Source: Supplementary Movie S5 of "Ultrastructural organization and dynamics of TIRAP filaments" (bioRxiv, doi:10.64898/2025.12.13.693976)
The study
The authors examine the structure and membrane behaviour of human TIRAP (MAL), an adaptor in Toll-like receptor signalling. It has a C-terminal TIR domain and an N-terminal phosphoinositide-binding motif. They use electron microscopy, artificial membranes and live or fixed cells.

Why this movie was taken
It is part of a cell-free set comparing two membrane compositions and two protein concentrations. Purified full-length human His6-TIRAP (10 µM), made in E. coli and labelled with 1 µM of the dye Dy547-trisNTA (protein:dye 10:1), was added to a glass-supported bilayer of DOPC with 5 mol% PIP2, a negatively charged phosphoinositide, at 37°C. TIRF microscopy detects fluorescence close to the glass. Orange shows the dye signal, reporting labelled TIRAP; the lipids are not shown in this channel. Single panel. Images were recorded at 1 frame per second for 400 s; the movie has 50-frame temporal binning, giving 9 frames, with a printed clock from 0 to 400 s. Whether display contrast is constant between frames is not stated. Scale bar 2 µm.

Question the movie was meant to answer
How do the amount and spatial arrangement of TIRAP signal on a PIP2-containing membrane change over time, if at all?

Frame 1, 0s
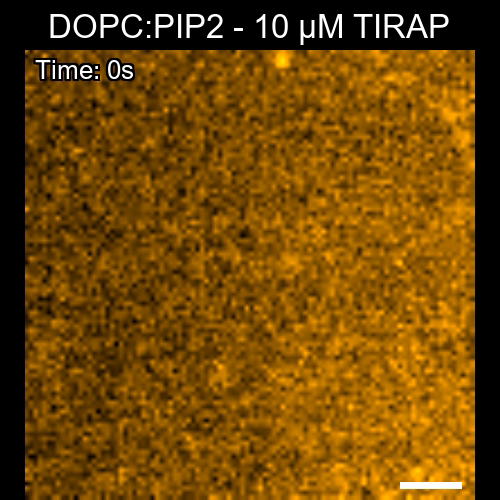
TIRAP is here reduced to its simplest partnership: purified protein meeting a fluid DOPC bilayer whose 5% PIP2 supplies negatively charged docking sites. In cells, TIRAP's basic N-terminal motif holds it at phosphoinositide-rich membrane, where its TIR domain links activated TLR2 or TLR4 to MyD88. Other work shows that TIRAP TIR domains can also self-assemble into filaments in vitro. With no receptor, MyD88 or cytoskeleton present, the experiment asks whether PIP2 and a high protein concentration are enough for TIRAP to accumulate, and whether it then stays spread out or organises into clusters or larger assemblies.

At the start, labelled TIRAP shows no clear higher-order arrangement. Its signal is weak and diffuse, with grain near the pixel scale that is probably mostly noise, so single grains should not be read as oligomers. One compact brighter spot near the edge of the field could be a small pre-formed aggregate or a local membrane defect. The broad side-to-side gradient may simply reflect uneven illumination. TIRF favours molecules near the glass, but at 10 µM, dissolved TIRAP and free dye within the evanescent field also contribute, so this frame alone cannot tell how much protein is already bound to PIP2.

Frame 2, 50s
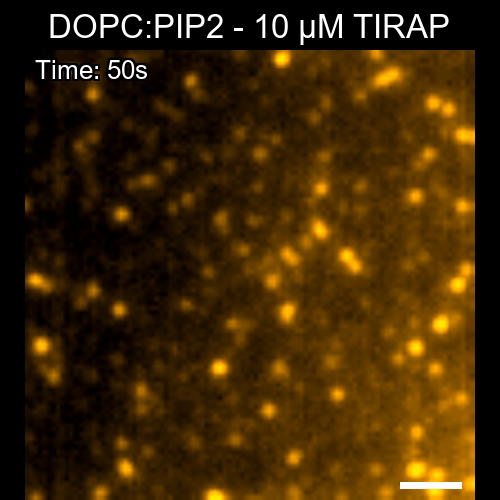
TIRAP now appears concentrated in about fifty separate clusters, so its membrane-proximal pool is no longer uniform. Most clusters are compact and near the optical resolution limit, so their true size and molecule number are unknown. Their varied brightness suggests unequal amounts of protein. The few elongated ones could be short assemblies or unresolved neighbours, not proof of filaments. Clusters that stay this sharp under 50-frame averaging are probably nearly immobile, unlike freely diffusing lipid-bound monomers.

TIRAP's basic motif probably brings it to the membrane, letting TIR domains contact one another and nucleate clusters at many sites. PIP2 need not be the trigger: in the companion movie, 10 µM TIRAP on DOPC without PIP2 also shows separate spots by 50 s. Preformed aggregates landing from solution, or protein trapped at bilayer defects, could look the same.

Many sites seem to have been seeded before the first frame could show them. The edge spot persists in place, a faint patch lower in the field now coincides with a bright cluster, and the first frame's grain matches the new cluster pattern weakly but well above chance. Clustering therefore looks more sudden than it was. Noise averaging and contrast rescaling also mean the darker background cannot be read as depletion of dispersed TIRAP.

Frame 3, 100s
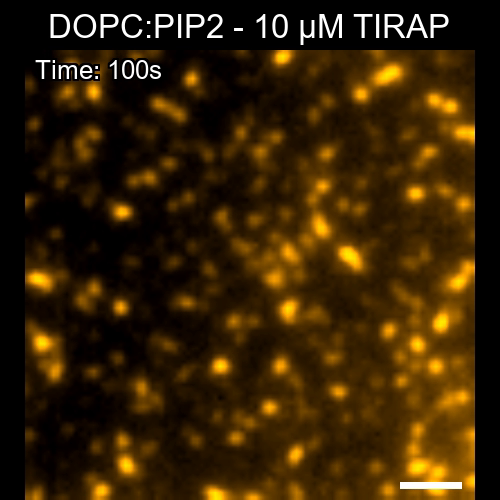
TIRAP is still accumulating on the PIP2 membrane, both by enriching sites it already occupies and by adding new ones. Most clusters keep their positions relative to one another, which strengthens the view that they are nearly immobile and argues against large-scale drifting together and merging. Gains are uneven: a dim cluster near the top edge becomes bright and faint spots appear in formerly empty gaps, while some neighbours barely change. Uniform contrast rescaling alone cannot explain that.

Growth probably reflects capture of TIRAP from solution or from a mobile membrane-bound pool, with TIR contacts retaining it. One rod, about 1 µm long, brightens without clearly lengthening, so this example does not show growth at its tips. It may have recruited protein along its length, or landed late in the previous averaging window and so looked dim. Elsewhere, a pair of clusters becomes a curved trio, suggesting new assembly beside existing protein, although unresolved neighbours remain possible.

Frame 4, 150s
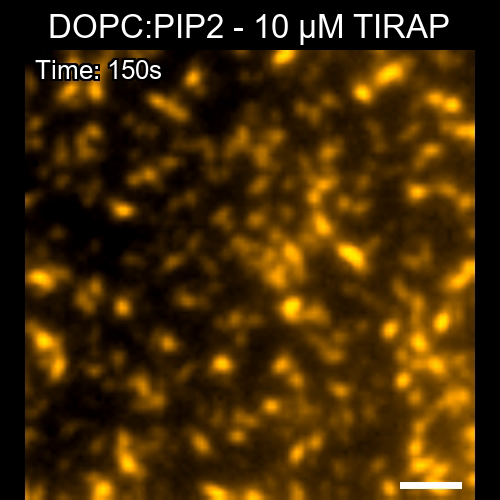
TIRAP is now accumulating mostly beside clusters already present, so separate deposits begin to link into short chains and patches. Near the left edge, two clusters that keep their positions become one curved band as signal fills the gap between them, which fits local addition better than clusters sliding together. Similar filling in the crowded lower-right region leaves a partly connected border around a dimmer area. At this resolution, though, linked signal may still be closely packed separate assemblies.

Growth remains selective. Several faint sites brighten, including one next to an established cluster, while some isolated bright clusters barely change or look slightly dimmer. Bound TIRAP may offer TIR surfaces that favour recruitment nearby, but local PIP2 enrichment or bilayer defects could produce the same bias. Dimming need not mean protein loss, since bleaching, dye exchange or contrast rescaling could contribute.

The rod gains a little length, from about 1.2 to 1.3 µm or slightly more, chiefly at one end. The bright spot at the top edge also starts to stretch into an oval. Both fit addition at the end of an existing assembly, but the steps are smaller than the optical resolution, so filament growth is not yet established.

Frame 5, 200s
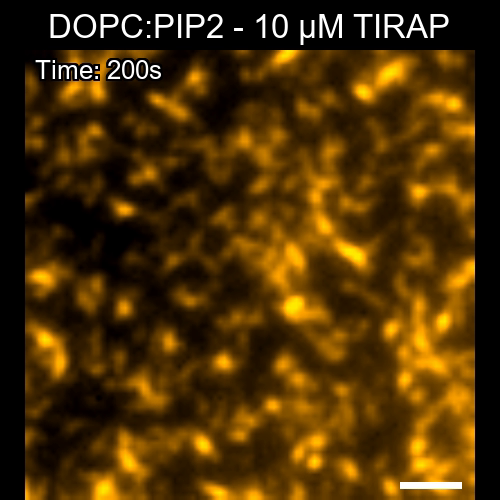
TIRAP is shifting from isolated deposits towards a loosely connected, uneven network, while still starting new sites. Near the lower edge, a compact cluster appears beside an established pair, making a trio, and another emerges a little further along in a previously dim gap. Both sharpen within one averaging window, so they could be fresh nucleation, or preformed oligomers landing from solution.

Directional growth is now clearer. The spot at the top edge, present since the start, sends out a thin tapering tail, so the part in view goes from about 0.8 to 1.4 µm long. TIRAP may be extending from an old seed, as expected for a filament, although a dim neighbour joining end to end would look alike. The rod further left stays near 1.4 µm but gains a faint side link to the cluster beside it.

Elsewhere TIRAP fills in between fixed neighbours: a bright central cluster runs into its dimmer side arm and gains a bridge to the deposit above, two streaks further up start to join, and the crowded right-hand spots blend into a band. Several isolated clusters stay the same or dim slightly. Dark gaps on the left shrink but persist, so TIRAP has not formed a uniform coat.

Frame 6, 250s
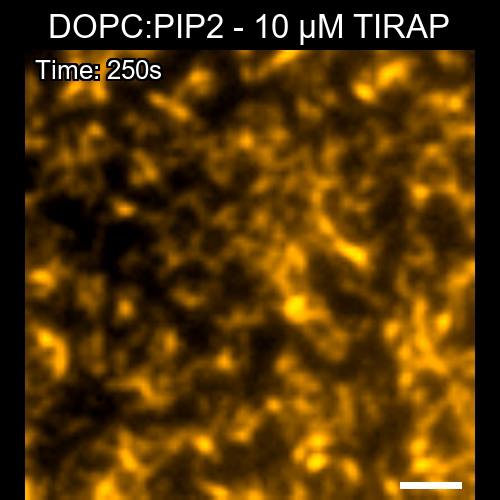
TIRAP is now mainly consolidating its network, with links filling in between sites that stay put. The bridge from the bright central cluster to the deposit above it strengthens, while its side arm extends into a faint loop. Further up, the two streaks that had begun to join become one nearly continuous curved strand. Near the lower edge, two members of the trio brighten, and a short band sharpens a little above them.

These joined deposits keep irregular, branched outlines instead of rounding up, which argues against liquid-like droplets fusing. TIRAP is probably held by TIR contacts and many membrane contacts in a slowly rearranging, gel-like or filamentous mesh, though individual filaments are not resolved.

Some isolated clusters look dimmer and less compact, so protein could be exchanging into the links, but bleaching or contrast rescaling would look similar. The rod has stopped lengthening at about 1.4 µm, while the tail from the top-edge deposit brightens along its length. The left-hand gaps keep shrinking as faint signal enters them, but coverage is still patchy.

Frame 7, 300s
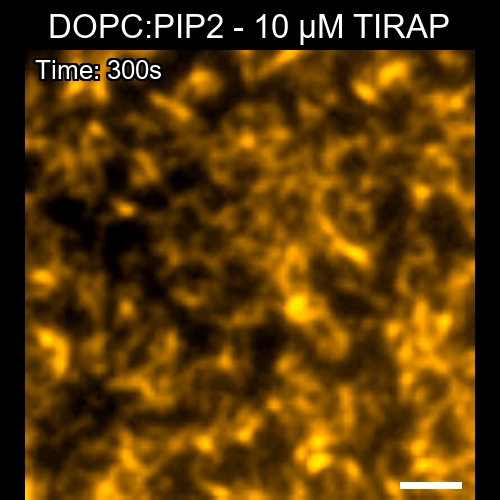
TIRAP is still adding protein along existing links while most of its network holds its shape. The clearest gain is beside the bright central cluster, where the faint loop off its side arm fills in and becomes a distinct curved band. To the right of the long curved strand, a weak hook also strengthens into a winding, S-like path. The strand itself persists, although its upper part dims, so local gains and losses now occur side by side.

Several of these paths curve around dim interiors instead of filling them. TIRAP may be assembling into flexible strands or bundles that bend and join, or these spaces may lack accessible lipid or intact bilayer; chance overlap in a blurred mesh could also look looped. Some isolated clusters fade slightly while the links gain, which would fit slow redistribution, but bleaching remains possible.

Accumulation has not stopped. As much of the field brightens as in the previous interval, and the sparse left side gains more than the crowded right, which uniform contrast rescaling would not produce. Thin, faint strands now cross parts of the lower-left gap, so its emptiness earlier reflected late assembly there, not membrane that cannot hold TIRAP. The darkest upper-left gaps stay open.

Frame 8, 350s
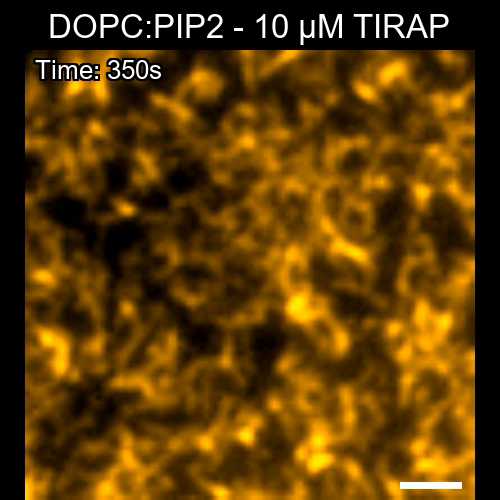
TIRAP keeps remodelling its network locally, without reorganising it. The largest gain is a new deposit beyond the end of the long curved strand's upper side, which about doubles in display brightness while its surroundings change little. Close below it, a faint arc becomes a more nearly closed ring. Such a strong local rise could be fresh nucleation on the mesh, or an oligomer landing from solution.

The outer side of the loop beside the bright central cluster gains protein and stands out more sharply, while its interior stays dim. In the crowded right-hand region, neighbouring spots blend further into one patch, and a small spot starts beside the lower end of the curved band near the left edge.

The strand's lower segment brightens slightly toward the middle while its far tip weakens slightly, so it gains no clear length. Short-range exchange of TIRAP could explain this, as could flexing within a tethered assembly or unequal bleaching.

Repeated dim centres make curved or looped assemblies more plausible, but do not establish closed filaments. Most deposits persist, consistent with many TIR and membrane contacts slowing rearrangement. The left side continues to fill with faint signal, leaving only its darkest gaps.

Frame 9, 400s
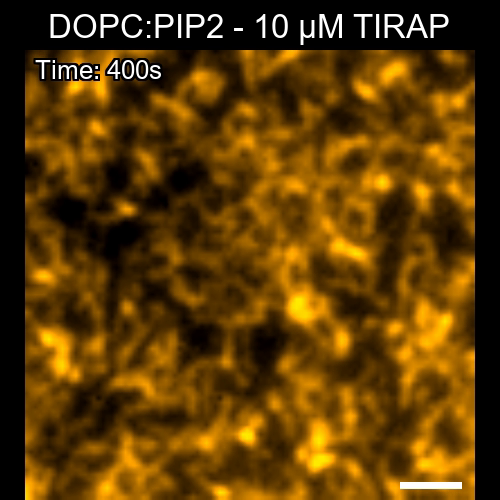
TIRAP has largely settled into a patchy, slowly rearranging network: this interval brings the smallest overall gain since linking began. Single sites still change. The deposit above the small ring keeps brightening and rounds up into a compact bright cluster while its neighbours barely change, and the spot beside the left-edge band grows too. This could be local recruitment, condensation of protein already there, or oligomers landing from solution.

Existing links mostly hold. The long curved strand, the loop beside the central cluster and the ring all persist, and the links weaken only slightly more than the deposits they join. That is too small to separate TIRAP leaving from bleaching, so it does not show links to be less stable.

Across the movie, TIRAP goes from seeds mostly hidden in noise to clusters, then to a connected mesh, without receptor or MyD88. The companion movies help assign the cause. At the same 10 µM, TIRAP on DOPC without PIP2 also forms spots that lengthen into rods and branched filaments, though sparser; at 1 µM with PIP2 it stays as separate spots. PIP2 is therefore not required, and high concentration looks necessary for linking. PIP2 probably adds sites and density. TIRAP's lipid-binding motif also folds on phosphocholine micelles (PMC5320522), which may explain binding to DOPC.

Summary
TIRAP probably docks on the membrane through its basic N-terminal motif, while TIR–TIR contacts hold neighbouring molecules together; neither contact is seen directly here. At 0 s the labelled protein gives a grainy, mostly diffuse signal with one clear bright spot, although the noise already hides a faint version of the later pattern. By 50 s it sits in about fifty compact clusters, and by 100 s existing sites have brightened and new ones have appeared. Most sites keep their relative positions, so TIRAP seems to be captured locally instead of gathering by cluster drift and fusion. From 100 to 250 s, protein fills in between these fixed sites, making chains, patches and branched links, and a few deposits lengthen. From 250 to 400 s, the sparse left side keeps filling, curved paths and a small ring sharpen, and single deposits brighten strongly, while most links persist. Dark gaps shrink but never close, so TIRAP does not form a uniform coat. This pattern fits a slowly rearranging, multivalent assembly better than round, fusing droplets, although individual filaments are not resolved.

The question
The movie answers the question partly. Spatial arrangement clearly changes: mostly diffuse at 0 s, separate clusters at 50–100 s, linked deposits at 150–250 s, and a patchy mesh by 300–400 s. More of the membrane area carries TIRAP signal over time, with gains largest between 100 and 200 s and small by 400 s. Uneven gains beside unchanged neighbours show that rescaling is not the whole explanation. Total bound protein cannot be measured, because each frame appears to be contrast-scaled separately and bleaching, dye exchange and dissolved fluorescence are uncontrolled. The companion movies narrow the cause. At 10 µM on DOPC without PIP2, TIRAP also forms spots that become rods and branched filaments, more sparsely and with straighter outlines. At 1 µM with PIP2 it remains as separate spots to 400 s. So PIP2 is not needed for clustering or elongation, high concentration appears to be needed for linking, and PIP2 probably makes the mesh denser. Differences in contrast and dye amount, with only one field of each, keep this qualitative.

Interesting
First, several late paths curve around dim centres, including the small ring at 350–400 s. They could be bent filaments, or protein bordering lipid defects. Confidence is moderate for loop-like signal and low for true rings. Super-resolution or atomic force microscopy with a lipid dye would distinguish these.

Second, the network grows mostly by infilling between fixed sites, but ends can extend. One rod goes from about 1.1 to 1.4 µm by 150–200 s and then stalls, and the spot present at 0 s at the top edge gains a tapering tail, its visible length rising from about 0.8 to 1.4 µm by 200 s. TIR domains of this adaptor form filaments in vitro (PMC8110528), so seeded end growth is plausible before crowding takes over. Confidence is moderate for elongation and low for the mechanism, because blur widens compact spots by about 0.1–0.2 µm over the movie and neighbours could join end to end. Adding differently labelled TIRAP in sequence would show where new protein enters, and TIR-interface mutants would test whether TIR contacts drive it.

Third, TIRAP assembles on DOPC alone, where no acidic lipid is supplied. Its lipid-binding motif folds on phosphocholine micelles as well as with phosphoinositides (PMC5320522), so a weaker, charge-independent attachment may be enough once TIR contacts add avidity; preformed filaments settling on the bilayer are an alternative. Confidence is moderate that PIP2 is dispensable and low on why. A motif mutant on both bilayers, and protein cleared of aggregates just before use, would test this.

